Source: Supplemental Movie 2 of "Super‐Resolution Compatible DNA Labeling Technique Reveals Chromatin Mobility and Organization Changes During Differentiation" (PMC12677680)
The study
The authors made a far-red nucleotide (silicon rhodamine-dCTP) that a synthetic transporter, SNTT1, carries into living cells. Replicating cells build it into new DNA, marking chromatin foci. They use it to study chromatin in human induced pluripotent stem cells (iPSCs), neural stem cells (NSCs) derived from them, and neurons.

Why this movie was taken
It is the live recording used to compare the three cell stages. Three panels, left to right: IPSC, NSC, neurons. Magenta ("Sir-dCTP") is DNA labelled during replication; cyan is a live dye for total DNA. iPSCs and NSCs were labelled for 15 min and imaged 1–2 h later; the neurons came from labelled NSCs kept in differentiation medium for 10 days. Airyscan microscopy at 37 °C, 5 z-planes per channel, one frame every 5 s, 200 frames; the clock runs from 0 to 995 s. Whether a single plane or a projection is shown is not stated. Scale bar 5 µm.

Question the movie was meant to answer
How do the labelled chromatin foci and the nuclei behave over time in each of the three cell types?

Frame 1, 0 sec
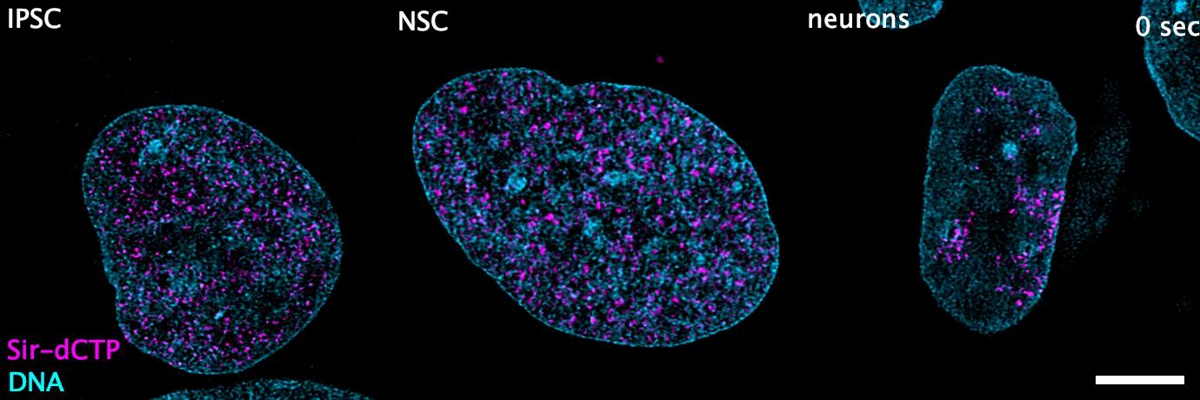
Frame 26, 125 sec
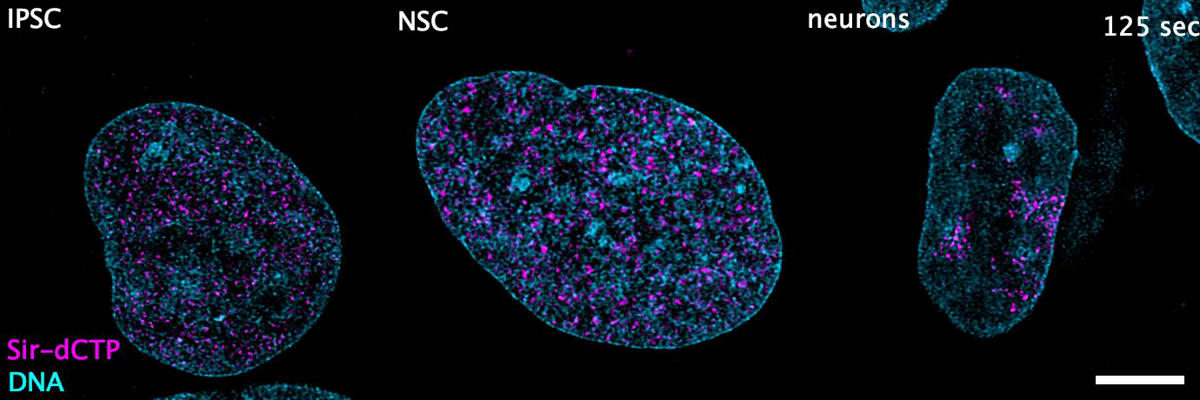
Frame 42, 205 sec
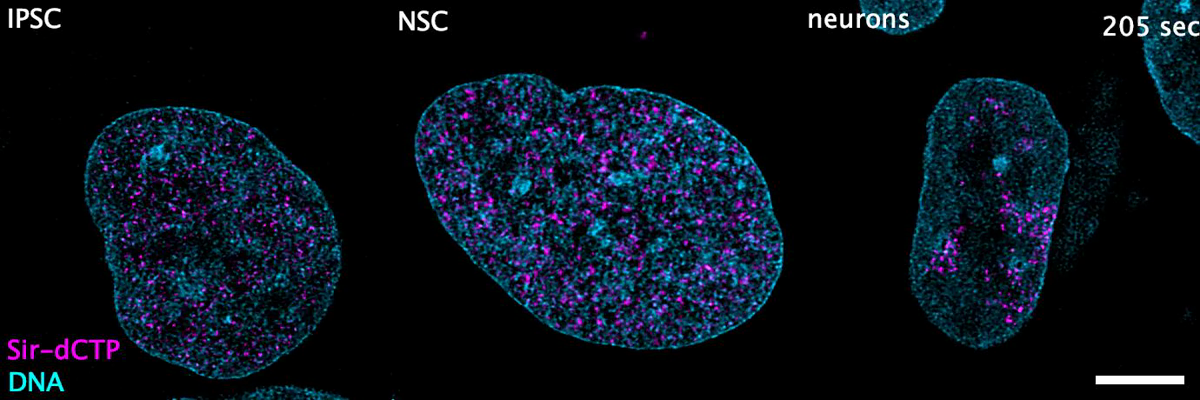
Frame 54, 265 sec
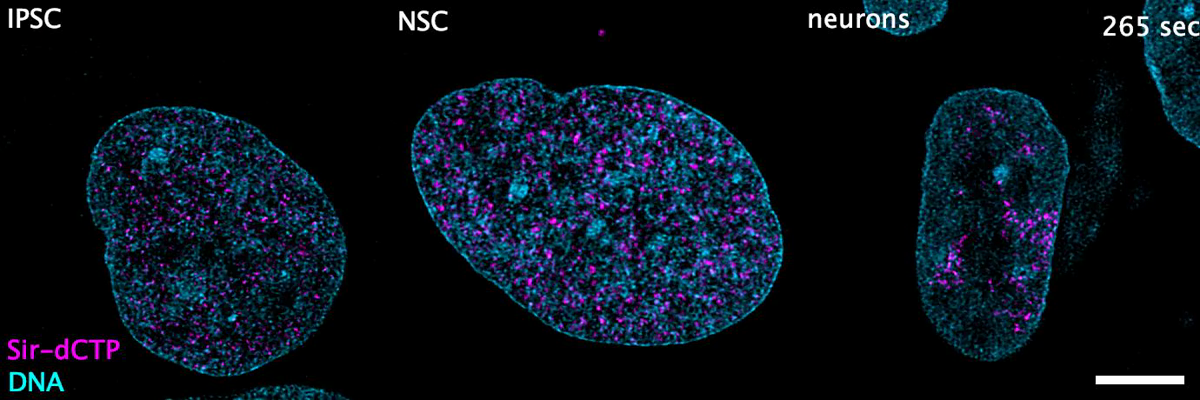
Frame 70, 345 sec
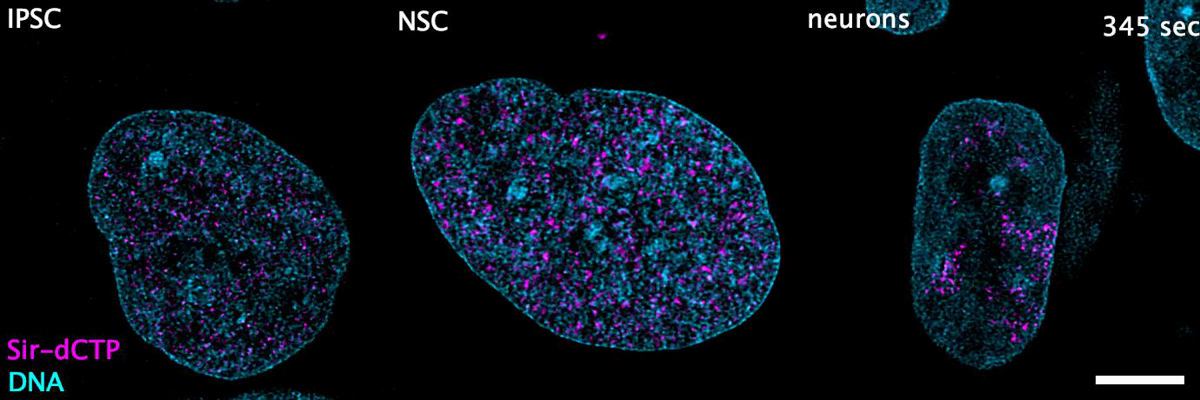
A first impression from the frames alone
Two labelled chromatin patches shift relative to each other inside the neuron, beyond rigid nuclear rotation. Seen in frames, rough estimates from the close-ups: relative to the compact clump, the left-flank patch swings outward and up the long axis by about 15° by 735 s and stays about 10° displaced at 995 s. The right-flank patch changes direction from the clump by only a few degrees. The left patch starts clearly below the right one and ends almost level with it, a relative axial shift of roughly 0.5–0.9 µm. The notes describe patches that ride along with their arrangement kept, so this is a departure. Inference: one side of the nucleus may shear or flare, carrying its territory along the other; the left wall also appears to tilt more than the right. A change of optical section could mimic part of this.

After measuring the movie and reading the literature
Neuron nucleus widens, spreading its labelled DNA patches
In the one neuron filmed, the nucleus turned a few degrees and its imaged outline became about 10% wider and 4% shorter over 16 minutes, and its labelled DNA patches moved apart largely with the rest of the nuclear contents rather than on their own.

Two limits come first. This is one neuron (1 of 1), and the decisive depth test could not be run because the five z-planes are not in the movie.

The reader saw the left-flank patch of labelled DNA swing away from the compact clump while the right-flank patch hardly changed direction. Tracking confirms a relative movement: the clump-to-left direction turns about 11° at peak and 9° at the end, the clump-to-right-upper direction ends where it began, and left-right landmarks separate from 4.49 to 4.96 µm. It is smaller than the claimed 15°, and the claimed 0.5-0.9 µm axial shift shrinks to 0.1-0.24 µm once nuclear rotation is removed.

What moves is the nucleus. A dense grid shows rotation of up to 11° and, mostly after 500 s, a 9.9% widening with 4.0% shortening and almost no shear. The envelope widens too, and the right wall tilts more than the left. DNA dye and SiR label give the same answer separately. The strictest test leaves each patch out of the fit: the surrounding DNA then predicts the left patch to 0.03-0.07 µm and the right-upper patch to 0.07-0.15 µm at every time tested, while they splay to opposite sides. Symmetrical splay added to rotation makes one side appear to turn and the other stand still.

Several measurements limit this. The field is not perfectly affine: the clump departs by 0.14-0.21 µm and the top cluster by 0.14-0.28 µm. Under the affine map 59% of foci are re-found, against 13% by chance; 41% are not. The pattern does not generalise: a live iPSC in Movie 4 deforms but keeps over half its rigid residual after an affine fit, and the NSC hardly deforms. Focus proxies are stable, but slow change of section remains possible. A rigid roll is unlikely because the stack is too thin (inference). The tracker itself is sound: a fixed iPSC gives 1.001/1.000 and synthetic stretches are recovered.

The paper mentions nuclear shape changes here and removes deformation by affine and non-rigid registration. Its T1/T100 overlay stops before most of the widening. Figs 3 and 4 plot no deformation over time. Earlier work describes labelled foci moving with cell shape while territory arrangement is kept (PMC3244381), and the same kind of correction (PMC535927).

Seen: patches riding with a widening nuclear image. Untested: cause, depth and volume. A real but ordinary effect.

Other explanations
1. Independent drift or one-sided shear of the left territory (reader's reading). For: clump-to-left angle changes more. Against: held out, the left patch is among the best predicted landmarks (0.03-0.07 µm); shear about 0.5%; the right wall tilts more. The clump, used as the reader's reference, itself departs by 0.14-0.21 µm. About 4%.
2. Rigid 3D roll or tilt. Five planes 170 nm apart span about 0.7-0.85 µm; features 4.49 µm apart could then appear to separate to about 4.57 µm (about 4.7 with 1.5 µm effective depth), against 4.96 measured (inference). About 4%.
3. Slow change of optical section toward a wider level. Against: foci persistence and stable focus proxies. For: 41% of foci are not re-found within 0.2 µm under the affine map, and depth is untested. About 10% as main cause.
4. Scan, stage or display distortion. Opposite signs on the two axes; NSC and fixed controls clean; no repeated or spliced frames seen. About 2%.

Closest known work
Nearest opened: PMC3244381. Same: replication-labelled foci and territories in living cells, relative territory arrangement preserved during cell movement (Video S1); it cites Bornfleth 1999 (not opened) for rare directional foci motion correlating with cell-shape change, in HeLa and neuroblastoma cells. Different: HeLa, no strain field.
PMC535927 (opened): affine and thin-plate correction because nuclei change size and deform; same principle, no neuron.
PMC10786458 (opened): displacement and strain maps under local heating; nuclear shape fixed.
PMC12677680 (source, opened): same nucleus, deformation corrected, not quantified.
PMC8099114 (title and abstract only): chromatin restructuring in neurons after activity changes; different phenomenon.
Left as new: only the numbers for this one human neuron nucleus.

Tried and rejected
Threshold mask leaked into the blurred neighbour; replaced by a radial trace. The adjacent nucleus as drift reference moves 8 px itself. Main-movie iPSC tracking kept 68 of 138 points, so its strain is not relied on. A check's frame-148 patch residuals (up to 0.33 µm) paired frames 143 and 148; time-matched held-out residuals replace them: the left and right patch residuals fall to 0.15 µm or less, but the clump and top cluster residuals remain. A claim that chromatin behaves as a coherent solid was dropped: not tested.

